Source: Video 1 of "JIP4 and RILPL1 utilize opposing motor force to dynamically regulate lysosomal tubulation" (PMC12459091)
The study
The authors use cultured cells to study how lysosomes respond to membrane damage, and what the Parkinson's disease kinase LRRK2 and its partner proteins do in that response. Damage is caused with LLOME, a drug that accumulates in lysosomes and harms their membranes.

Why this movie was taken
It follows LRRK2 over time in one living U2OS cell (human cell line) treated with LLOME. The cell was transfected with HaloTag-LRRK2 for 36 h; the caption mentions no siRNA. The single colour, magenta, is HaloTag-LRRK2, labelled with a far-red Halo dye (JFX650, according to the methods). No lysosome, centrosome or nucleus marker is shown. There is one panel, a maximum intensity projection of a confocal stack, with one stack every 5 min from 0 to 120 min (25 frames); the clock is printed in the frames. LLOME was used at 1 mM; the first frame is labelled '+ LLOME'. Scale bar 10 µm.

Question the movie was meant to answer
Where is LRRK2 in the cell during the two hours of LLOME treatment, and does its distribution change with time?

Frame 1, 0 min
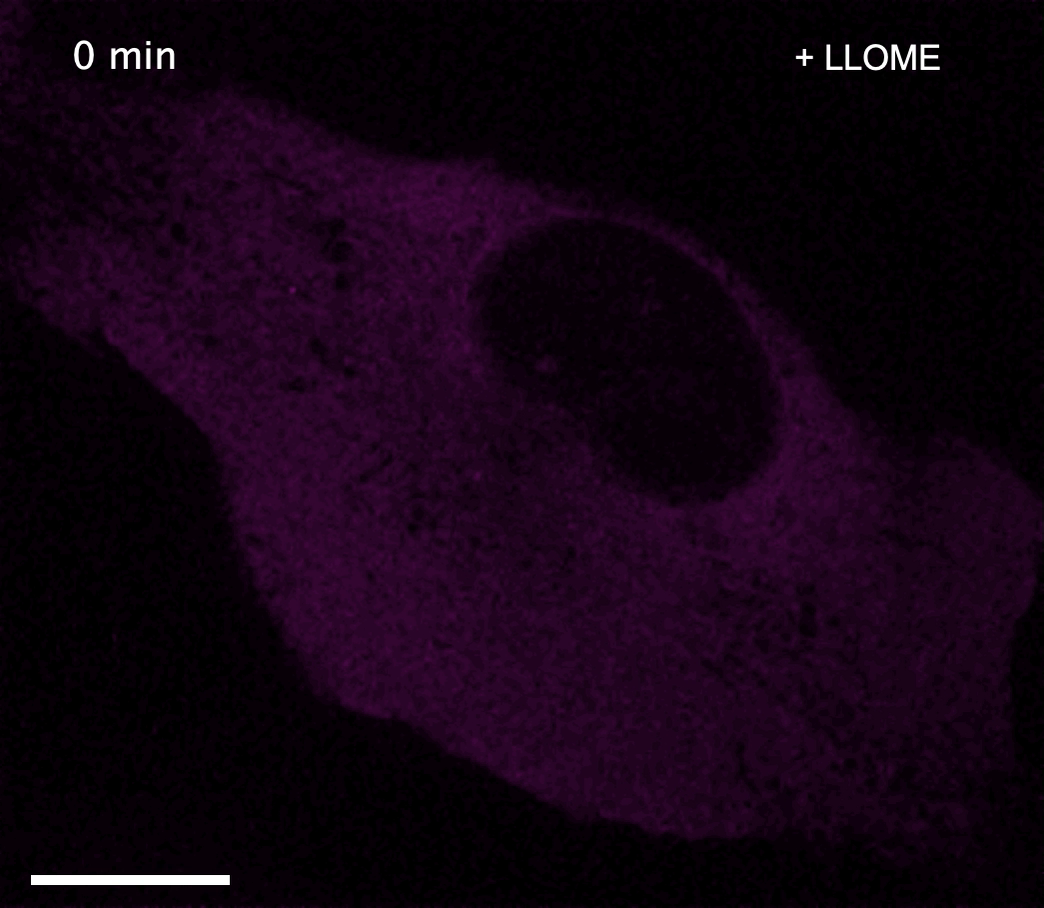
At the start of LLOME exposure, this U2OS cell holds its LRRK2 almost entirely in the cytosol. HaloTag-LRRK2 fills the cytoplasm as a fine, even haze and is largely kept out of the nucleus, as expected for a kinase of nearly 290 kDa before the tag, too large to diffuse through nuclear pores. Small round gaps in the haze are probably vesicles or other organelles that exclude the protein; some could be lysosomes, but none show a LRRK2 rim. Only one speck stands clearly above the haze, a pinpoint about 9 µm from the nucleus near a group of these gaps; a few others barely show. LRRK2 may already sit on a vesicle there, but no sizeable membrane-bound pool is evident yet.

From other work, most LRRK2 rests in the cytosol in a low-activity state, and Rab GTPases bound to GTP on membranes can recruit it [PMC9576273]. There it phosphorylates Rabs such as Rab8 and Rab10, which bring in effectors like JIP4. LLOME enters lysosomes, where cathepsin C polymerises it into membrane-damaging chains; protons and calcium leak out, and repair machinery arrives within minutes [PMC7224388].

The experiment asks whether and when LRRK2 leaves this soluble pool, and where it goes. Without a lysosome marker, the identity of any structure it joins will have to be inferred.

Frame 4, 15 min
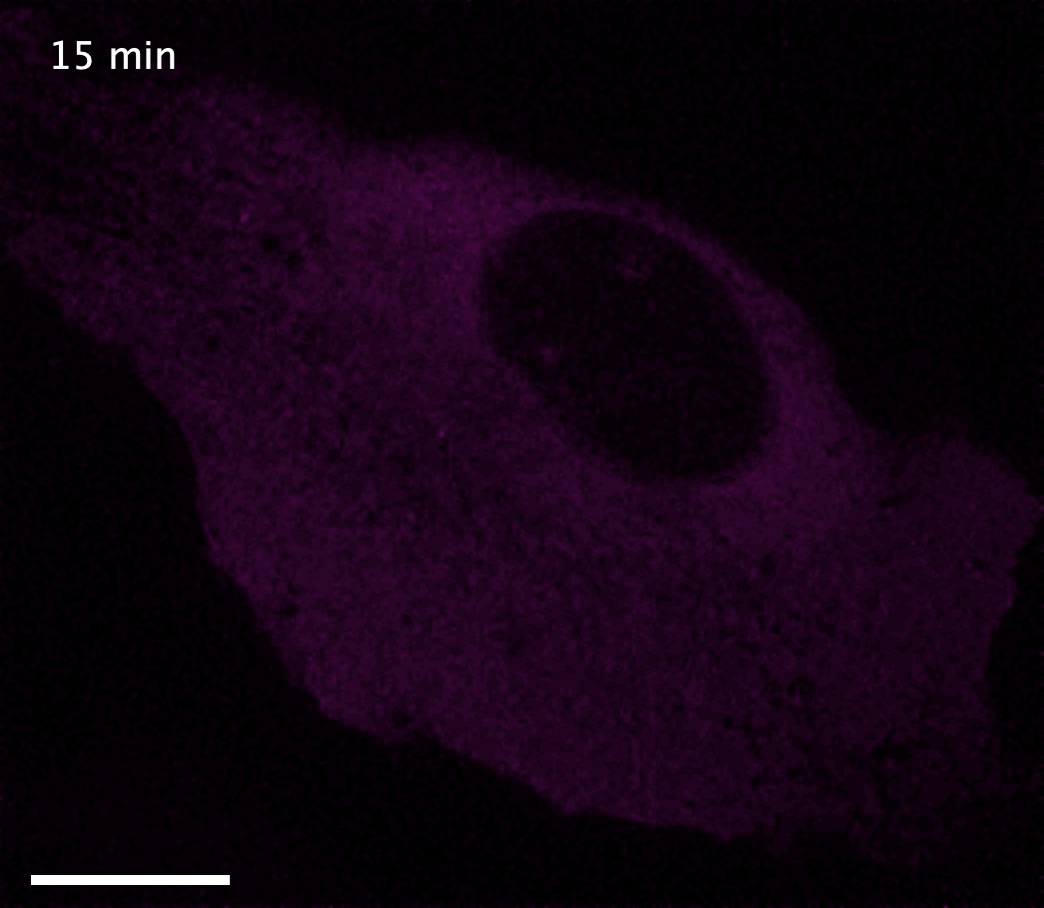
LRRK2 stays in the cytosol through the first 15 minutes of LLOME. The haze remains continuous and shut out of the nucleus, and no rims form around the dark vesicle-like gaps, which themselves persist and drift. A few faint specks were already present at the start, including one that drifts along near those gaps and one in the cytoplasm beside the nucleus. They do not clearly multiply or brighten, so they are not evidence of recruitment.

In other cells, LLOME permeabilises lysosomes within about a minute and ESCRT-III assembles on them within five [PMC7224388]. If that holds here, damage alone is not enough to pull in visible amounts of LRRK2; probably a slower step must come first, such as building up active Rabs on the membrane or attaching GABARAP to it, both of which other work ties to LRRK2 activation by LLOME [PMC13682606]. A small bound pool could still be hidden by the overexpressed soluble protein.

The haze dims by about a tenth toward the cell margin but holds steady around the nucleus, which argues against uniform bleaching and suggests that the outer cytoplasm is becoming thinner. With no puncta to account for it, this should not be read as LRRK2 leaving the cytosol.

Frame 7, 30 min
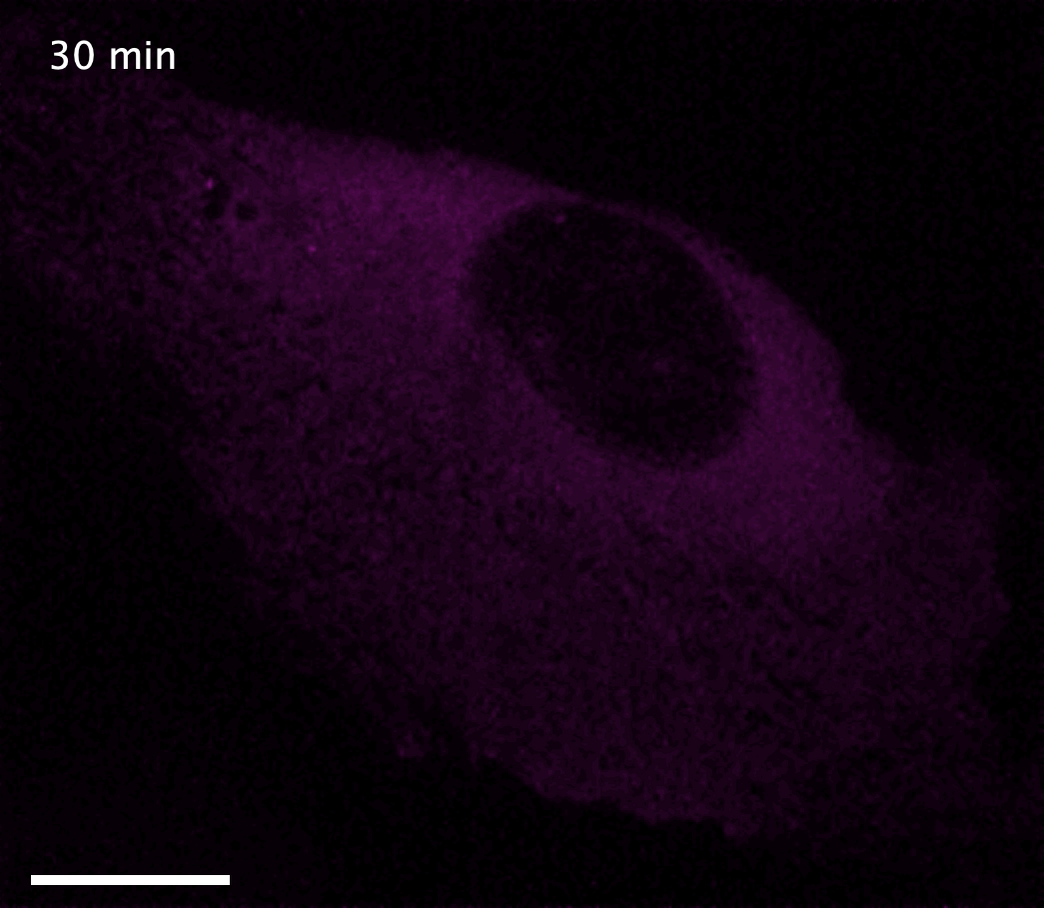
LRRK2 is still overwhelmingly cytosolic at 30 minutes, but the cell body around it is changing shape. The margin on the side away from the nucleus, crisp at 15 minutes, fades and draws inward from 20 minutes on, leaving a small tag of cytoplasm at the edge. Since 15 minutes the haze has become mottled and about a quarter dimmer in the outer cytoplasm, and roughly 17% brighter around the nucleus. Probably the lamella is thinning and cytoplasm is shifting toward the thicker centre, although an imaged volume that drifts upward off the flat lamella would look similar. Neither is evidence that LRRK2 is binding perinuclear membranes. Stress from LLOME or ordinary cell movement could each cause a retraction.

One speck is probably the first LRRK2 gathering on a membrane. It has stayed near the dark vesicle-like gaps since the start, moving no more than about 2 µm between frames, and at 30 minutes, now touching a gap, its signal is about twice what it was at 15 or 25 minutes. A second speck between the gaps and the nucleus is sharp only in this frame, so its persistence is untested. The gaps themselves still lack complete LRRK2 rims.

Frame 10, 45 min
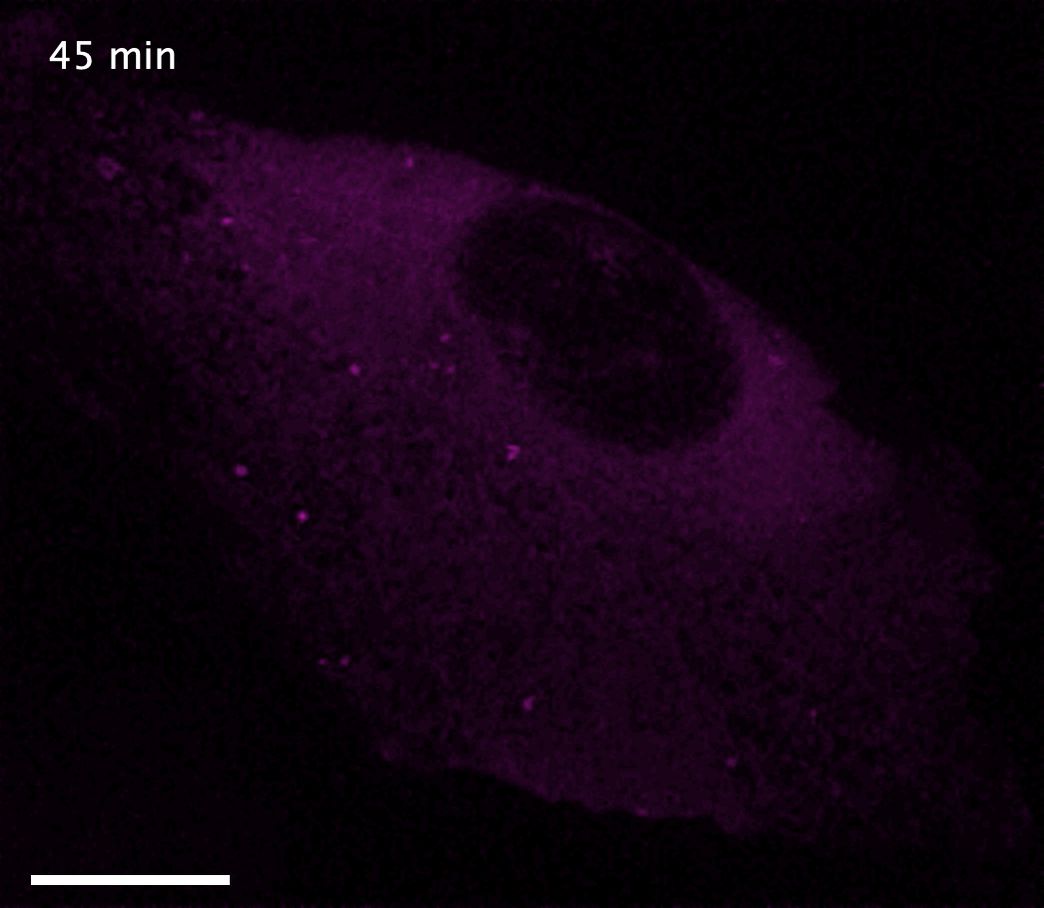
LRRK2 is now leaving the cytosol for discrete structures, the first convincing recruitment in this cell. A few spots appear at 35 minutes, then more and brighter ones at 40, and by 45 minutes between fifteen and twenty are scattered from beside the nucleus to the cell margin. The haze stays strong, so only a small share of LRRK2 has moved.

Most spots are too small to resolve, but one beside the nucleus is hook-shaped, and a faint ring about 1 µm across, far from the nucleus, brightens between 40 and 45 minutes. Those shapes suggest LRRK2 coating vesicle membranes rather than clumping, and damaged lysosomes are the likeliest hosts, though endosomes remain possible.

The delay and then quick rise would fit feed-forward recruitment: in other work, phosphorylated Rabs bind LRRK2's N-terminal region and hold more kinase on the membrane [PMC9576273]. The staggered, scattered onset suggests each organelle crosses that threshold separately. One forerunner fits this: the speck beside the dark gaps stays with them to 40 minutes and carries over twice its 25-minute signal by then, so LRRK2 has built up on one persisting structure. Most other spots move too far between frames to trace.

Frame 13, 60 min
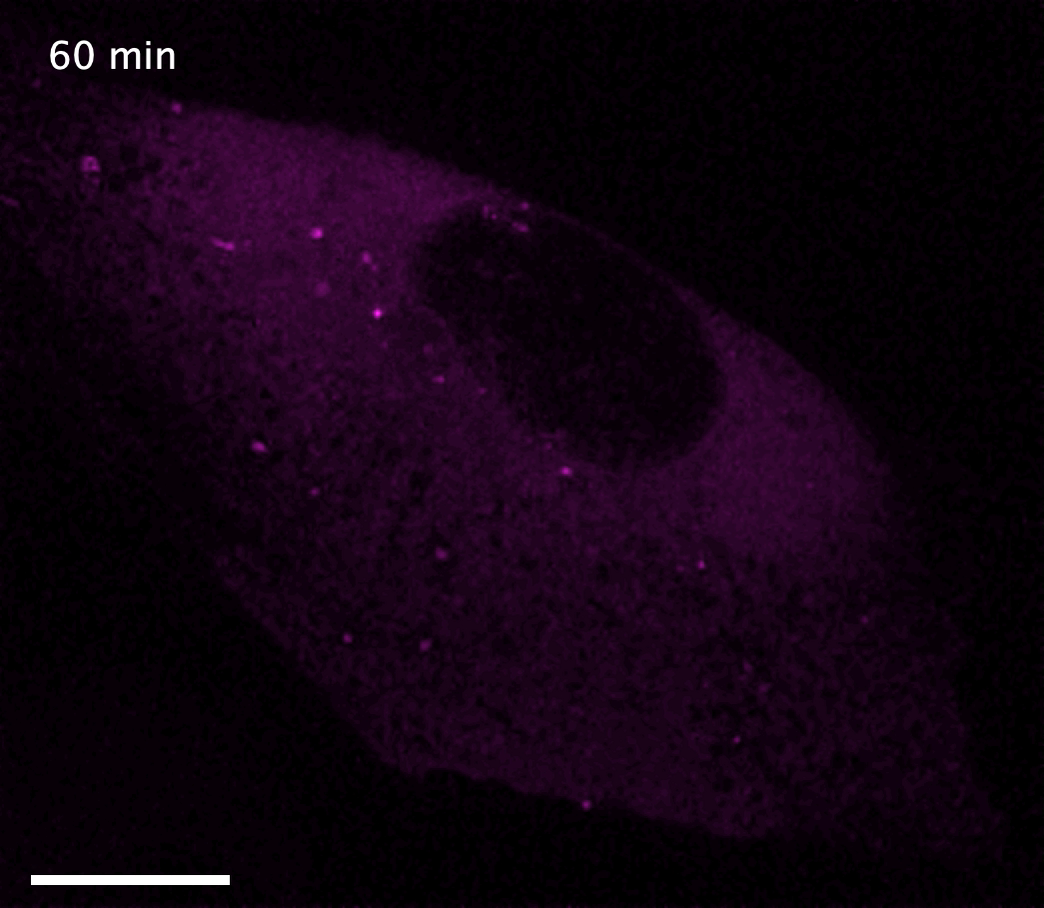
LRRK2 keeps gathering on vesicle-like structures, with the clearest gain in the cytoplasm beside the nucleus. Few spots lay there at 45 minutes. By 55 several had appeared, including the brightest so far, and one of similar brightness sits close by at 60, when a first small group of faint spots also shows at the nuclear tip. Other spots remain scattered out to the margin, and the strong haze shows that most LRRK2 is still soluble.

The ring far from the nucleus persists and is fully closed by 50 minutes, which strengthens the case for LRRK2 on a vesicle's limiting membrane. Between 45 and 60 minutes it shrinks from about 1.1 to 0.8 µm while its rim becomes nearly twice as bright, yet its total LRRK2 rises by less than a fifth. The vesicle therefore seems to be contracting and concentrating its coat, more than gaining new kinase; loss of volume or removal of membrane could do this.

A streak about 1 µm long appears at 55 minutes, and a similar one lies about 1.3 µm away at 60. In other work, LRRK2-phosphorylated Rabs recruit JIP4, which promotes tubules from damaged lysosomes; this could be one, but a vesicle moving during the stack would also smear. The perinuclear gain could reflect new recruitment or inward transport by dynein, and five-minute sampling cannot separate them.

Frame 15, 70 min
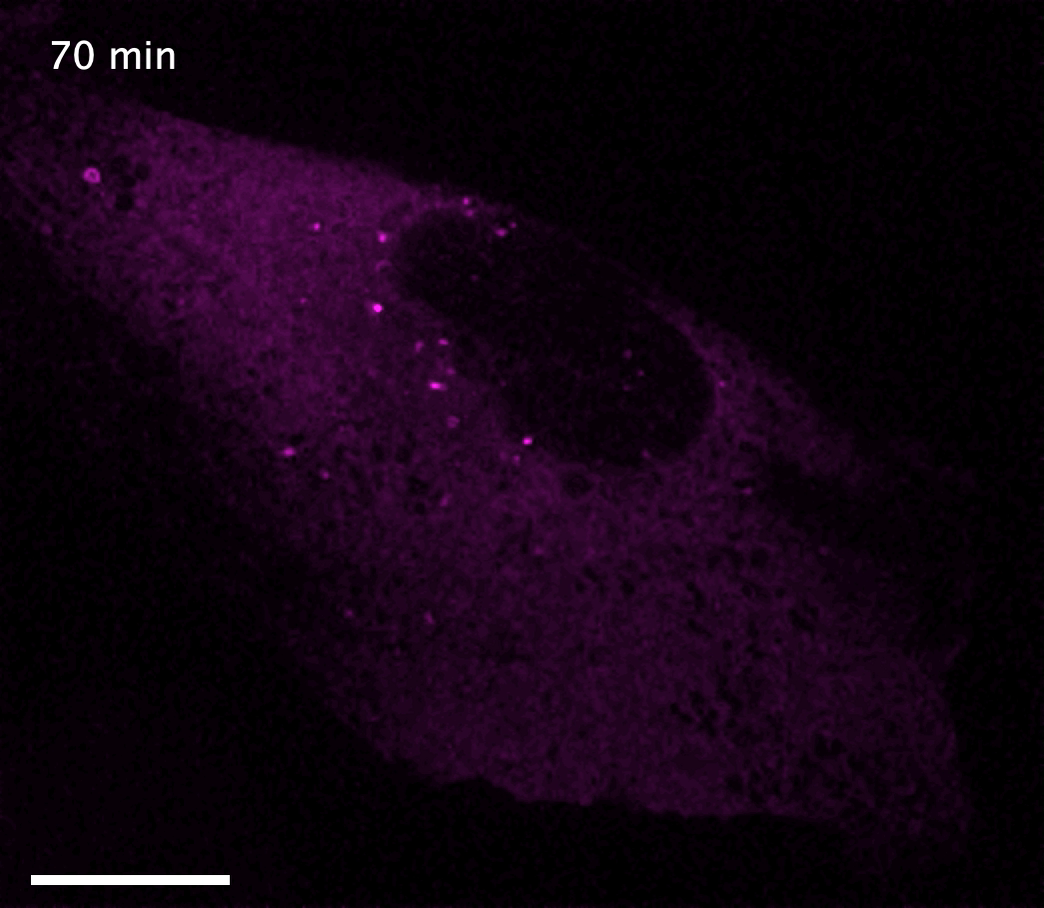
LRRK2's bound pool is now concentrated beside the nucleus. By 70 minutes a loose string of bright spots follows the nuclear edge facing the ring-bearing end of the cell, including the group at the nuclear tip. Spots more than 10 µm from the nucleus fall from about twelve at 60 minutes to seven at 65 and 70, while those within 4 µm rise from about nine to seventeen. Inward movement of LRRK2-coated vesicles, probably by dynein, could produce this, as could new recruitment near the nucleus with release at the periphery. Most LRRK2 remains soluble.

The distant ring stays closed and keeps its size of about 0.8 µm, but now carries about a third more LRRK2 than at 60 minutes, so kinase is still being added to that membrane. The dark vesicle-like gaps right beside it stay unrimmed, so recruitment is selective: these neighbours may be undamaged, lack the right Rabs, or not be lysosomes. A streak still lies near the earlier ones at 65 minutes, turned to a new angle, and is gone by 70.

Between 65 and 70 minutes the haze away from the nucleus brightens by about a quarter, the far end thins and more gaps appear, all in one step. A change in imaged depth is the likeliest cause, so the gaps are weak evidence of vacuole swelling. The loss of peripheral spots began before it.

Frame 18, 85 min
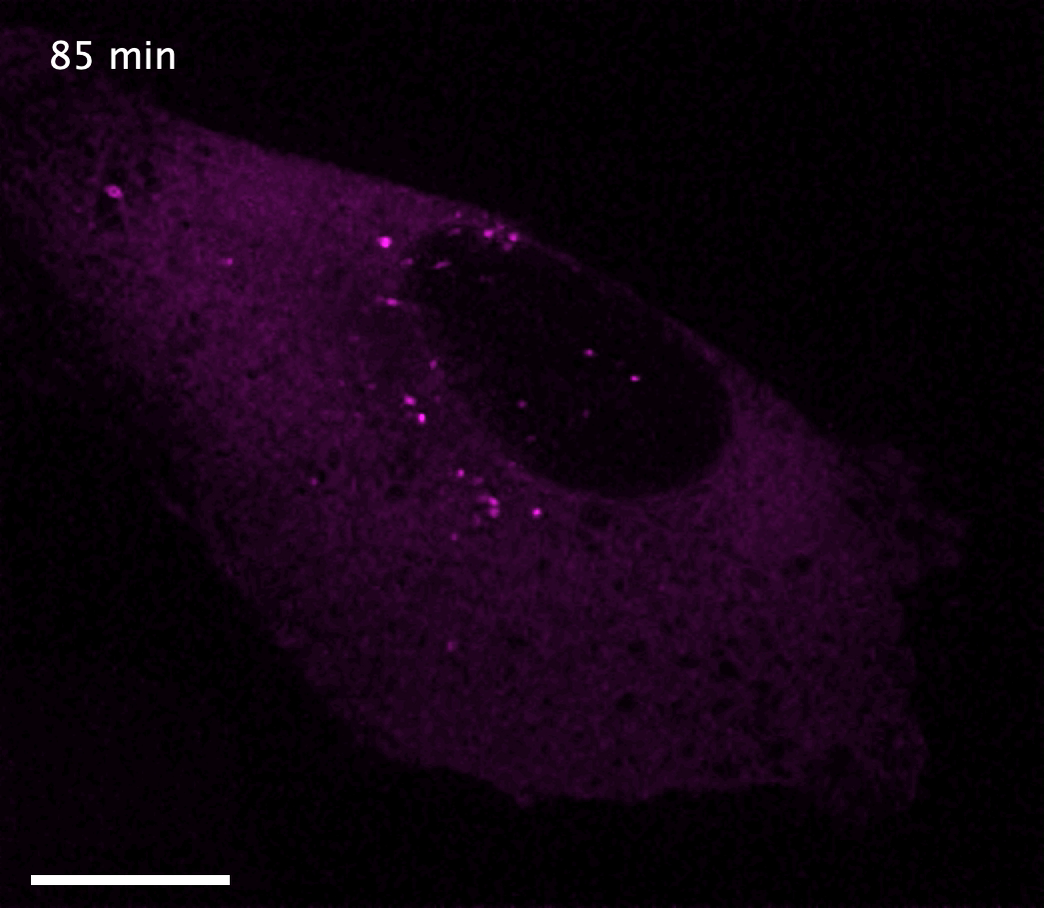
LRRK2-bound membranes remain gathered around the nucleus, and one now appears to be drawn into tubules. A bright spot by the nuclear edge at 70 minutes is replaced in almost the same place at 75 by a thin, bent, possibly forked profile about 2 µm long. At 80 a spot there carries a tapering tail about 2 µm long, and at 85 a compact spot keeps a short projection. Because changing shapes recur within about 1 µm, this is probably one vesicle reshaping, which supports tubulation better than the earlier streaks did, though its identity across five-minute gaps is inferred. It would fit JIP4-driven tubules pulled along microtubules. In the study's companion movies, JIP4 tubules leave rings about 1 µm across and can detach within a minute, so sparse sampling would catch few.

By 85 minutes several spots group beside the nucleus, the cluster at its tip persists and holds about a quarter of the bound signal, and a spot near the far margin at 80 is gone. This fits inward transport, though no centrosome marker shows the destination. Spots over the nucleus probably sit on vesicles above or below it.

The distant ring persists after 40 minutes, now compacted to about 0.7 µm, so LRRK2 can stay on one vesicle. The opposite end's gaps become fewer, weakening the case for progressive vacuole swelling.

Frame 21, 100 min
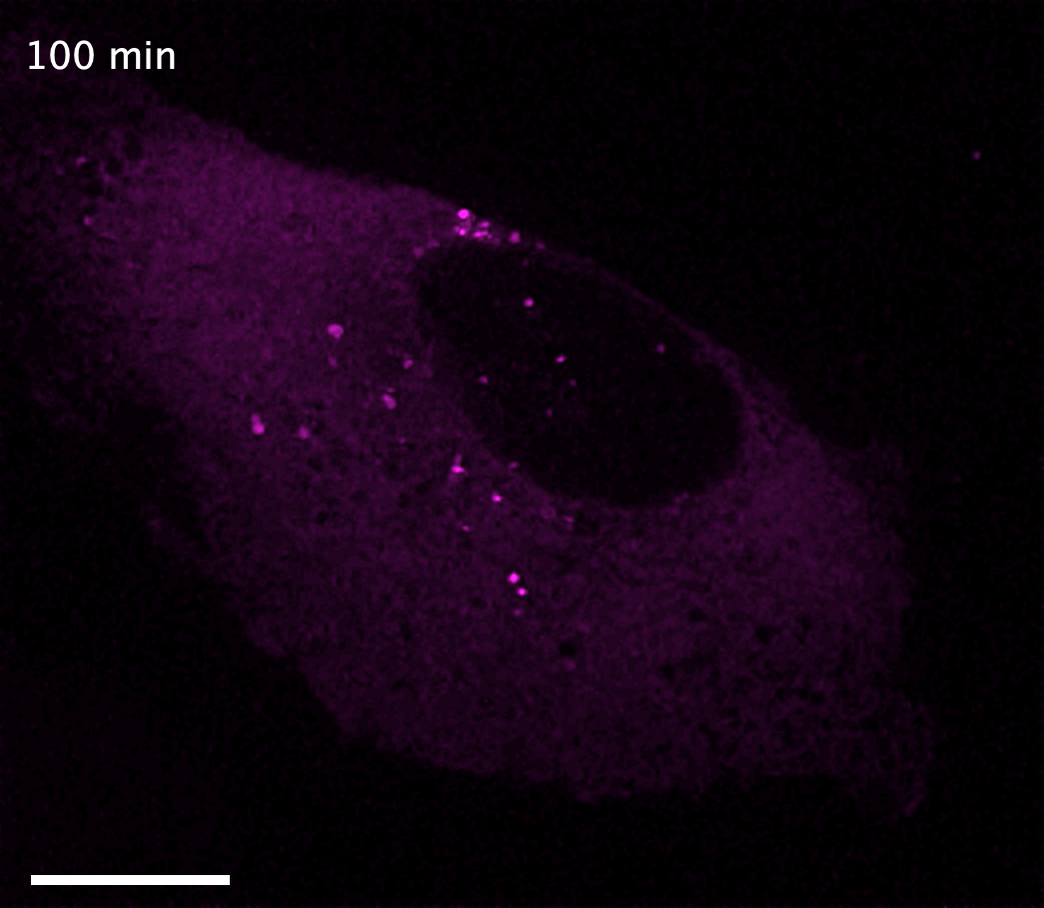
The LRRK2-coated ring far from the nucleus, parked for over 40 minutes, now appears to travel inward. It is gone from its old place at 90 minutes, and a ring of similar size lies about 6 µm nearer the nucleus. By 95 it is another 6 µm along, then it barely moves. If this is the same vesicle, it is the strongest support yet for inward transport, probably dynein runs broken by pauses, with LRRK2 kept on the membrane. Its former neighbours, the dark gaps, stay behind largely unrimmed.

LRRK2 spots at the nuclear tip brighten and pack into a tight cluster by 95 to 100 minutes, as gathering or tethering of vesicles would produce. Yet the group alongside the nucleus loosens, and bright spots and larger blobs lie farther out at 100, so traffic is not simply one-way. The blobs could be swollen, fused or touching vesicles. One spot carries a short stalk, another possible tubule. Most LRRK2 is still cytosolic.

